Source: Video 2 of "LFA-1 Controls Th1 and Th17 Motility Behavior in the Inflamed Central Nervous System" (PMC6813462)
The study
The authors use two-photon microscopy in living, anaesthetised mice with experimental autoimmune encephalomyelitis (EAE, a multiple sclerosis model induced with the myelin peptide MOG35-55) to film how transferred myelin-specific Th1 and Th17 T cells behave in the subarachnoid space of the exposed lumbar spinal cord, and test the role of the integrin LFA-1.

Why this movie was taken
It is the Th17 example, to be compared with a matching Th1 movie; no antibody is applied. 2D2 TCR-transgenic Th17 cells (green, dye-labelled, probably CFSE) were injected intravenously 48 h before imaging at the disease peak (clinical score 4). Red/orange: blood vessels, filled with intravenous Qdot 655. White lines are tracks of selected cells; the yellow ring is the authors' mark for judging vessel permeability to the red dye. Single panel, 3D rendering of z-stacks (28 steps, 2.5 µm apart). The printed clock runs from 0 to about 30 min, 46 frames, about 40 s apart. Scale bar 50 µm.

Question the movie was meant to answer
How do Th17 cells lying away from the vessel walls move in the spinal meninges: how far, how steadily and in what directions?

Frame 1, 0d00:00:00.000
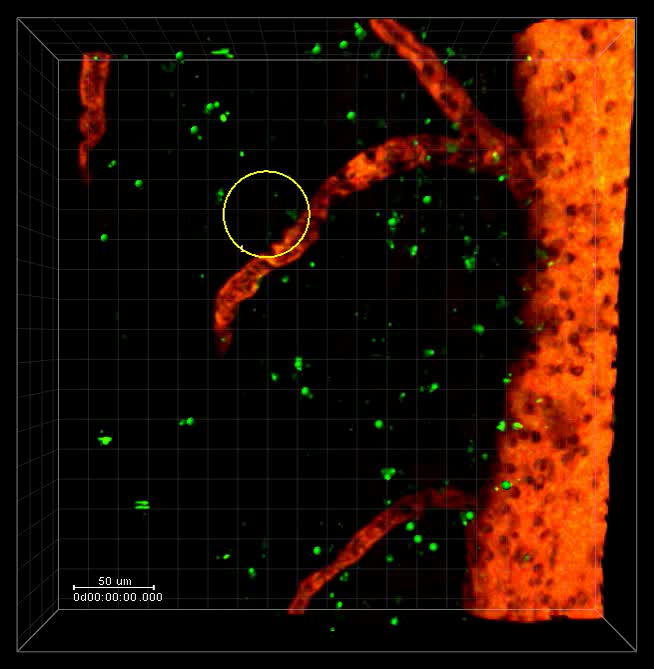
The spinal meninges at peak EAE are an inflamed compartment where T cells that have left the blood search for antigen on the cord surface. The wide vessel is probably the dorsal spinal vein; 65–80 µm of its width is in view, but it is cut off by the edge of the imaged volume, so it is wider still. The narrower branches joining it are probably draining venules. In other EAE work, myelin-specific T cells arrest on such vessels using integrins, cross the endothelium, then crawl through the leptomeninges and contact phagocytes presenting myelin peptides. LFA-1, whose ligands include ICAM-1, can support adhesion and crawling. With no antibody applied, this movie should show how untreated Th17 cells move outside vessels.

Forty-eight hours after transfer, many 2D2 Th17 cells already lie in the tissue between the vessels, so much of the extravasation has presumably happened. Many look compact and rounded, partly because solid tracking markers seem to cover some of them, while others are irregular or clustered; some overlap vessel walls, though in this projection they could lie inside, above or below them. Qdots stay largely within the vessels and the ringed tissue is dark, so there is no gross leakage of particles this size, even though the cells have got out. Cell-sized dark gaps in the plasma label are probably unlabelled leukocytes, many perhaps slowed or adherent at the inflamed wall. No tracks have developed yet, so motility cannot be judged.

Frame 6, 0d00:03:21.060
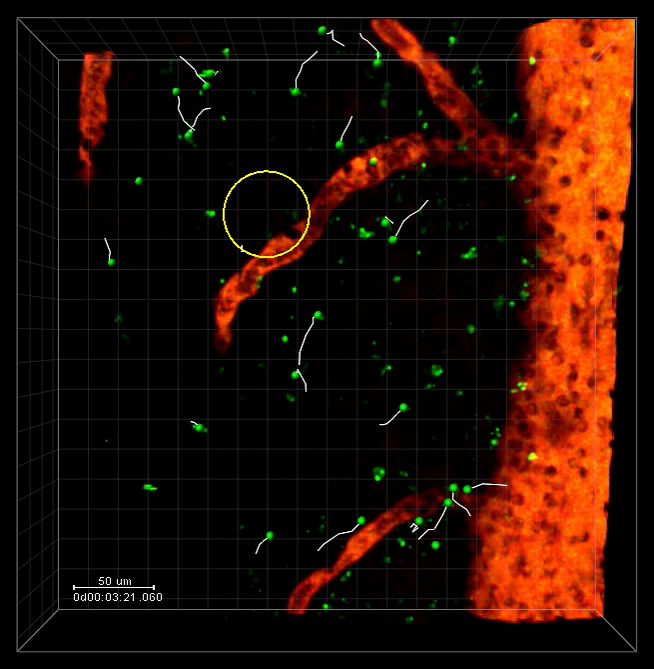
The extravasated Th17 cells are actively crawling, and they behave as individuals. Over 3.4 min the fastest tracked cells cover about 30–35 µm, roughly 10 µm/min, on gently bending paths, a speed typical of T cells crawling in tissue. One cell takes up almost the position a neighbour has just left, while that neighbour heads off a different way. Such divergent headings argue against cerebrospinal fluid flow or tissue drift carrying them, and show no shared chemotactic direction so far. Three cells end close together where the lower venule meets the large vein, which could be chance or a local cue, or only overlap in depth.

Other cells barely advance: one jitters beside that venule, another takes an early step and then slows, and some untracked irregular bodies stay put while changing shape. Contact with antigen-presenting phagocytes could hold them, but those partners are unlabelled; engulfed, dye-laden debris is another possibility. The ringed tissue stays free of Qdots, so crawling continues without visible gross leakage.

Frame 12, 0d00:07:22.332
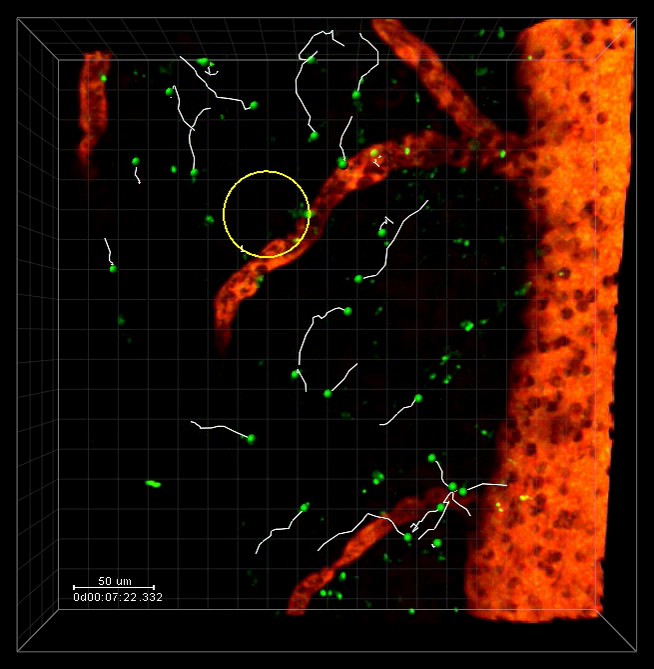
Individual Th17 cells switch between crawling and pausing, so a slow cell is not necessarily a committed one. The cell that jittered beside the lower venule now moves about 15 µm toward the large vein. The one that had stalled after an early step runs some 30 µm. Others show the reverse: one cell holds its exact position throughout, and another advances only about 5 µm. Brief engagement of antigen-presenting cells could cause such stops, but those partners are unlabelled.

Fast cells keep 8–10 µm/min but now turn, some sharply, and headings remain mixed, which fits a local search more than a shared gradient. One cell's path crosses the lower venule, probably above or below it. At the venule–vein junction one cell leaves, another turns back in, and two sit side by side, so the site is a place of turnover, not a stable cluster.

A cell overlying the large vein creeps steadily along it at about 6 µm/min, far too slowly to be carried by blood; it probably crawls on the wall, on either side. The ringed tissue remains free of Qdots.

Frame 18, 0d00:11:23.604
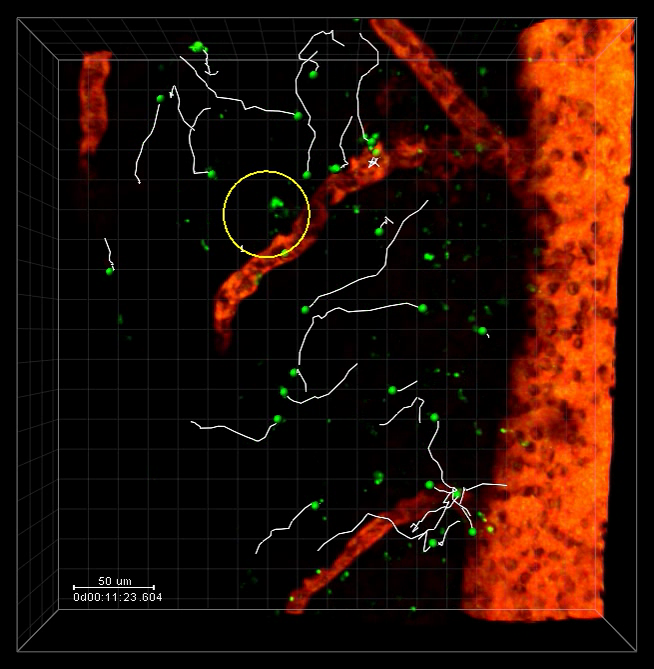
The Th17 cells now show sharply divided behaviour, with long, persistent runs alongside lasting arrest. In mid-meninges two cells travel in opposite directions, one covering about 45 µm toward the large vein and the other nearly 40 µm away from it. Both keep roughly 10 µm/min, so a common gradient or flow still looks unlikely. A cell near the far vessel, slow earlier, has run about 40 µm, which confirms that pauses are reversible.

Other cells remain held. The cell fixed earlier has scarcely moved, and one overlying the upper venule retraces a star-shaped path without net progress, probably through adhesion or contact with an unlabelled perivascular phagocyte. Several tracked cells now lie along this venule, while those at the lower junction keep dispersing.

An irregular cell leaves the upper venule's edge, moves some 20 µm into the ringed tissue within about two minutes and then slows. Whether it has just extravasated is unclear, but its entry brings no visible Qdot leakage.

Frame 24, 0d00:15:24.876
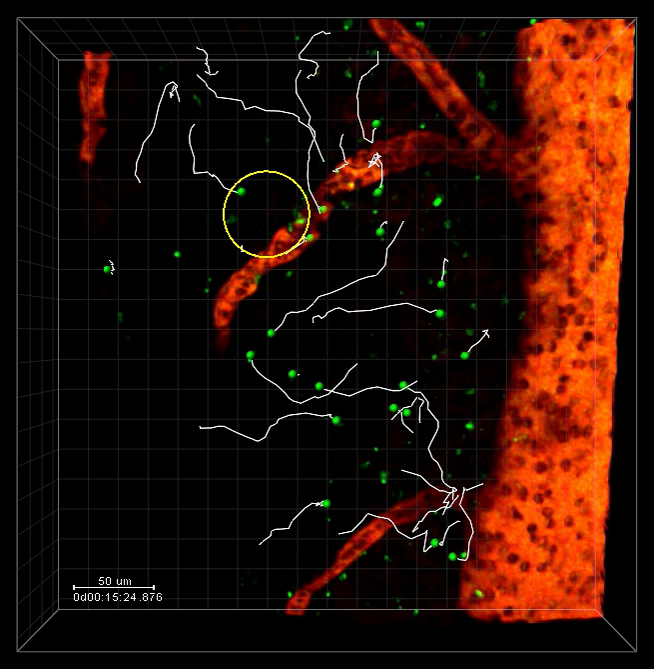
The Th17 cells keep exchanging crawling and arrest: one long hold ends while others continue. The cell that traced a star over the upper venule stays put for about two more minutes, then leaves the wall and moves about 20–25 µm into the open meninges, so it was probably held by a transient adhesion or contact. By contrast, the mid-meninges cell fixed since about 2:00 has still shifted only a few micrometres in 13 min. The cell that had run 45 µm toward the large vein slows, then stops short of it, perhaps on meeting an unlabelled phagocyte.

Elsewhere runs continue without a shared heading. In mid-meninges one cell covers about 45 µm away from the large vein while another travels 35 µm toward it, and two near neighbours between the upper venule and large vein move apart. A cell from the lower junction joins a path another has just used, possibly along a common matrix or cellular support, or only by overlap in projection.

Another tracked cell creeps along the upper venule. The irregular body in the ring seems to return toward that vessel, which makes recent extravasation less certain. The ringed tissue remains Qdot-free.

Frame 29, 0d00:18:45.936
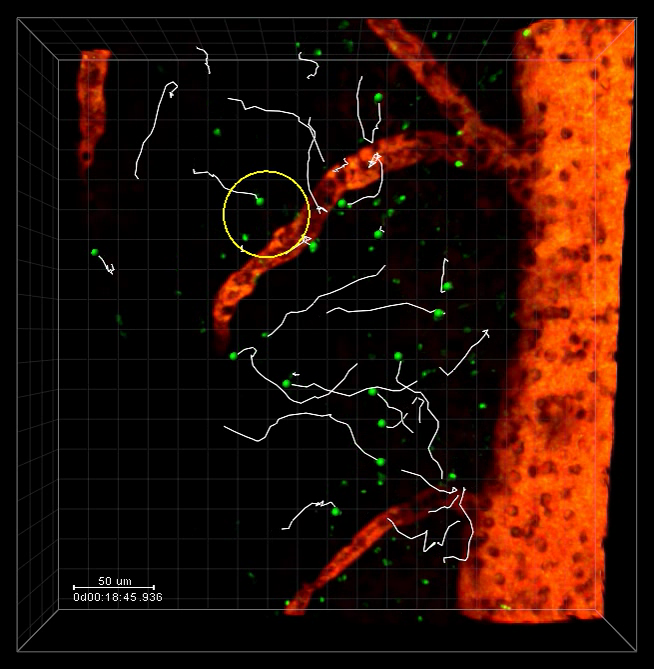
The Th17 cells go on alternating search and arrest, and vessels prove to be places they approach as well as leave. The cell freed from the upper venule curves back, moving about 20–25 µm along its margin, while an untracked neighbour crawls a similar distance to the venule–vein junction. Perivascular phagocytes or wall-bound cues could attract them, or random turning may simply bring them back.

The two cells near the large vein's flank barely move, so the one that stopped short has now been held for about six minutes. The mid-meninges cell fixed since about 2:00 is not seen to leave: its marker ends after 16:45 and a dim body stays at the spot, as if it sank from focus or broke up. By contrast, the long-jittering cell near the far vessel sets off in the last minute or so. One mid-meninges cell runs some 35 µm toward the large vein; another hooks back, then heads away, and two near neighbours separate, so headings stay mixed.

Several other tracks end, including those at the lower junction, probably through loss of tracking or depth rather than cell death. Two cells now occupy the ringed tissue, still without visible Qdot leakage.

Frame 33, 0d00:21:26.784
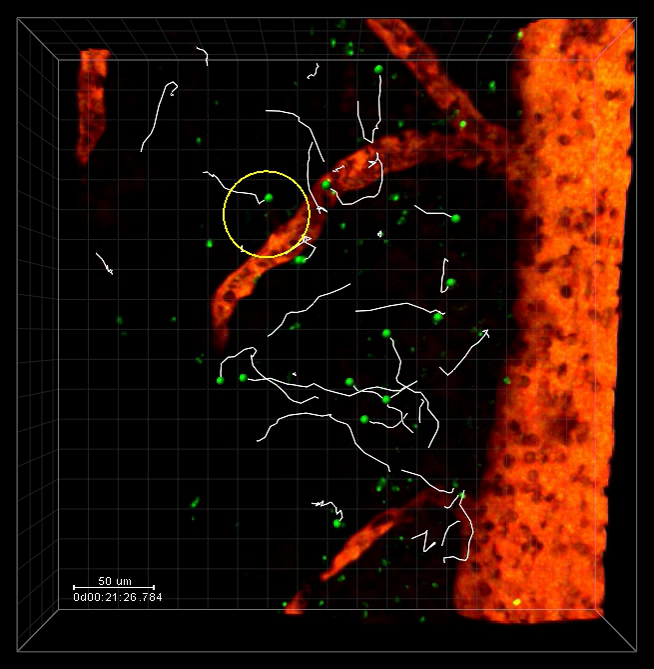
The Th17 cells continue to search locally in the meninges, and direction remains each cell's own. Two mid-meninges neighbours crawl away from the large vein (about 25 and 15 µm), while a newly tracked cell runs some 26 µm toward it at about 12 µm/min. An untracked cell also reaches that vein's flank. Two cells that were apart now approach within about 15–17 µm as one turns back; this could be chance or a shared partner cell, which is unlabelled.

The cell freed from the upper venule does not simply follow its wall: it crosses the vessel in projection, moving about 15 µm from one flank to the other, so it probably crawls over or under the outer wall. Two cells near the large vein's flank stay arrested, one for nearly nine minutes now, consistent with sustained contact. A third, below the upper venule, stayed within a few micrometres for over 14 min until its marker was lost in the last minute; no departure is visible.

One cell leaves the ringed tissue while another creeps within it, without visible Qdot leakage. The cell that set off near the far vessel disappears from view; thinning of the lower venule's signal suggests a depth shift may contribute.

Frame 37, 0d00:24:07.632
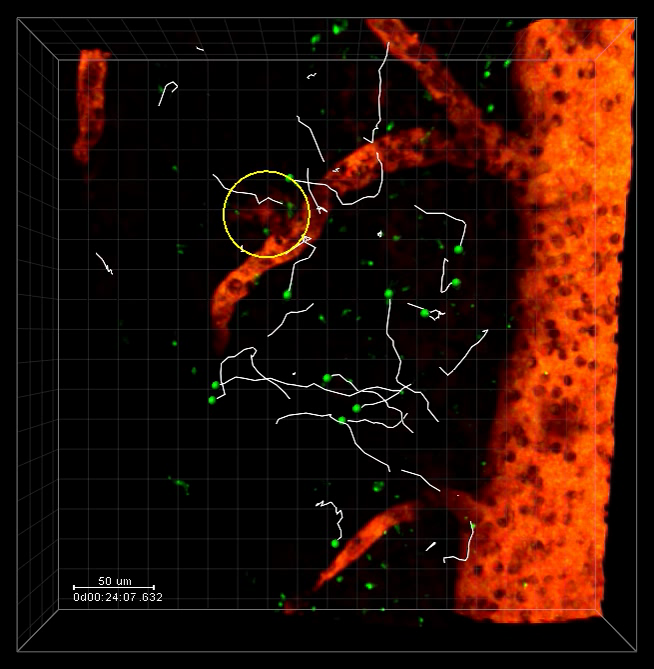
The vessel barrier near the upper venule now appears to fail locally. Qdots show up in the ringed tissue as a patch of roughly 300 µm² within one 40 s interval, by 23:27, raising the signal there about fourfold over the previous frame, and by 24:07 the patch is already more irregular, with cell-sized dark gaps. Plasma escaping through opened endothelial junctions or a small wall breach and flowing around cells is the likeliest reading. No vessel in view moves at that moment, which argues against a depth shift; a capillary filling or a Qdot-laden phagocyte is less likely but not excluded. In other work, meningeal venules leak a plasma tracer at the EAE peak and IL-17A impairs the brain endothelial barrier (PMC10151683), but nothing here reports the cause. The Th17 cell that had crossed the venule crawls on about 22 µm and reaches the ring's edge by 23:27, and another was already inside. That is only a coincidence in time, since earlier cells entered without leakage; so abrupt an onset could also reflect myeloid cells or imaging injury.

Crawling elsewhere continues. One cell leaves the venule's lower flank for about 23 µm, and several mid-meninges cells move 12–18 µm away from the large vein, while another heads about 25 µm toward the upper venule. The approaching pair closes to about 10 µm, perhaps at a shared partner. Of the two arrested cells by the vein's flank, one stays held and the other starts to edge back.

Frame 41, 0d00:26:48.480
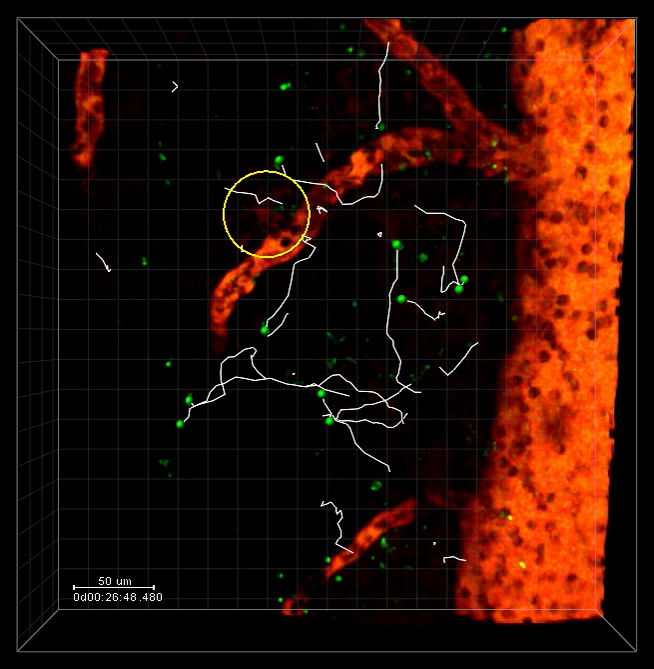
The Th17 cells keep searching, and two meetings turn out differently. The mid-meninges pair that had been converging passes within about 5 µm, then separates to roughly 17 µm, so my suggestion of a shared partner holding them is weakened. Near the large vein's flank, one cell travels about 25 µm to join another, and they are still adjacent at the end. The long-arrested cell beside them finally moves off about 17 µm, so a hold of some ten minutes can still be reversible.

Other runs continue near 10 µm/min in mixed directions: one covers about 30 µm toward the upper venule, while two neighbours run 17–23 µm away from the large vein side by side, possibly along shared tissue structure.

Two cells overlying the large vein creep at about 8 and 5 µm/min, probably crawling on either face of its wall.

The Qdot patch spreads outward toward the ring's rim while its core dims to well under half its first brightness. That is what a short leak would do as its tracer disperses around cells, rather than a leak still feeding the spot. The Th17 cell that crossed the venule moves just outside the ring.

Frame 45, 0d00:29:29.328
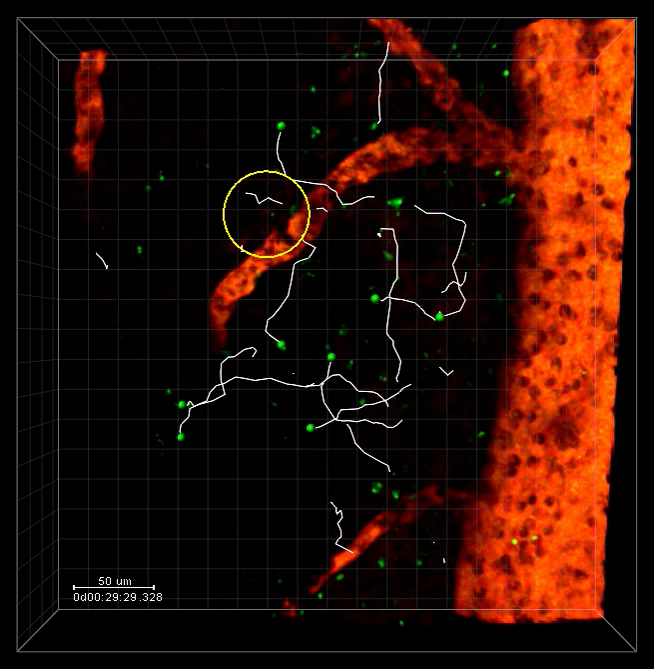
The Th17 cells end the half hour still searching locally. The pair near the large vein's flank breaks up: one partner fades from view, while the other loops about 25 µm to where the long-arrested cell had been held. This hints at a lasting local stop, perhaps a resident phagocyte, though renewed arrest is not yet shown. The former occupant crawls on at about 6 µm/min.

The mid-meninges pair separates to about 45 µm, while the two side-by-side runners slow to 2–3 µm/min. The cell that had crossed the upper venule crawls another 20 µm or so into open tissue, so its time at the wall was only a passage. Two cells overlying the large vein, if correctly followed, crawl in opposite directions along it, which excludes carriage by blood.

The Qdot patch in the ring has fallen to roughly a quarter of its peak, most of the loss coming before 28:49, and its reticulate pattern has blurred. A brief leak that stopped, with the tracer then diluted or taken up, fits best; a breach that stayed open would have kept feeding the tissue. Overall, Th17 motility is intermittent, with runs often near 10 µm/min, without a shared heading.

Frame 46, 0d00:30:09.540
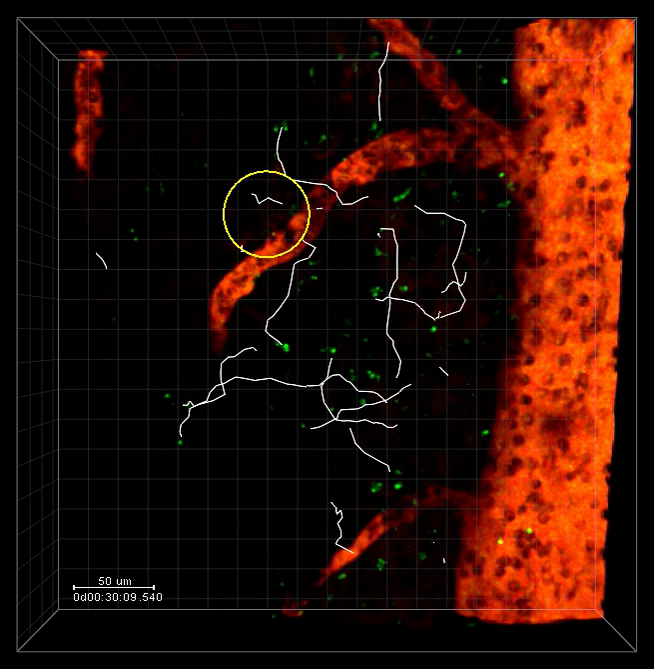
The Th17 cells are still moving in the last 40 s, and the cell that returned to the former arrest site near the large vein's flank does not stay. If correctly followed, it has already moved about 7–8 µm on, which weakens my idea of a lasting local stop. The site's former occupant now shows little net movement. Several mid-meninges cells advance only about 3–4 µm, and an irregular cell below the upper venule lengthens in place, so shape change need not mean travel. Two cells overlying the large vein shift about 5–9 µm, again far slower than blood flow.

Tracked cells now appear without their solid markers and look irregular or fragmented, which suits amoeboid crawling better than the smooth spheres suggested.

Only a faint trace of Qdots remains in the ringed tissue, still above its level before the patch appeared, which fits a short leak being cleared or diluted rather than an open breach. The cells thus end with mixed speeds and headings, pausing without visibly settling together.

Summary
At peak EAE, transferred Th17 cells that have left the blood search the inflamed spinal meninges by individual amoeboid crawling. From 0:00 many already lay between the vessels. By 3:21 the fastest ran at about 10 µm/min, on mixed headings that argue against cerebrospinal fluid flow. From 7:22 cells switched between running and pausing. By 11:23 long runs coexisted with near-complete arrest. Some holds ended: one cell left the upper venule by 15:24, and another, held about ten minutes near the large vein, left by 26:48. Two others stayed within a few micrometres for 13–15 min and were never seen to leave before their markers were lost. Vessel margins were approached, crossed and abandoned, and cells that met separated again. Brief or sustained contacts with antigen-presenting phagocytes could explain the stops, but such partners are unlabelled. The ringed tissue excluded Qdots until a patch appeared abruptly by 23:27; it spread, faded to roughly a quarter by 29:29 and left a trace at 30:09, so a short leak is likeliest. Crawling continued to the end.

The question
The Th17 cells can move far, but intermittently and without a shared direction. Runs reach 8–12 µm/min, but marked cells average about 5.6 µm/min and spend nearly a quarter of their steps below 2 µm/min, close to published Th17 values of about 5 µm/min and 0.28 (PMC10151683). Net travel over 6.7 min is typically about 30 µm (5–50); the farthest cells go 120 µm in 16 min and at least 140 µm in 20 min, while others hardly move. Headings show no common axis. The matching Th1 movie shows the same vessels on the same clock: Th1 cells there are faster (about 6.9 µm/min), straighter (net/path 0.77 against 0.63) and clearly aligned along the cord and large vein. The movie pair therefore answers the question well for this one field: 11:23 and 18:45 show Th17 range and mixed headings best. Tracks are author-selected, many end early and depth is flattened; without the LFA-1 movies it says nothing about integrin dependence. Another EAE model found the reverse, Th1 slower and less straight (PMC7694901), so the subset difference depends on setting.

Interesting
First, arrests range from one or two minutes to over thirteen, and only some are seen to end, without visible division or clustering. Short and lasting antigen-presenting contacts may coexist; dying or engulfed cells are another explanation for the longest. I am confident of the range, but not of the cause. Phagocyte reporter mice, a calcium sensor in the T cells, MHC class II blockade and non-myelin-specific control cells would test it.

Second, Th1 cells in the same tissue follow the cord's axis while Th17 cells do not, although Th17 neighbours sometimes share routes (26:48). Matrix fibres or chemokines may guide one subset more, or Th17 cells may stop and turn more often. Confidence in the difference is moderate, low for the mechanism. Collagen second-harmonic imaging and comparison with randomised tracks would help.

Third, Qdots burst into the ring by 23:27 while Th17 cells are nearby. No vessel moves at that moment and the patch spreads as it dims, which favours a brief leak over a depth shift; a Qdot-laden phagocyte is less likely. I am fairly confident of leakage, but not of any T-cell role, because earlier cells entered without it. Faster imaging with labelled endothelium and phagocytes, and a second tracer, would separate these.

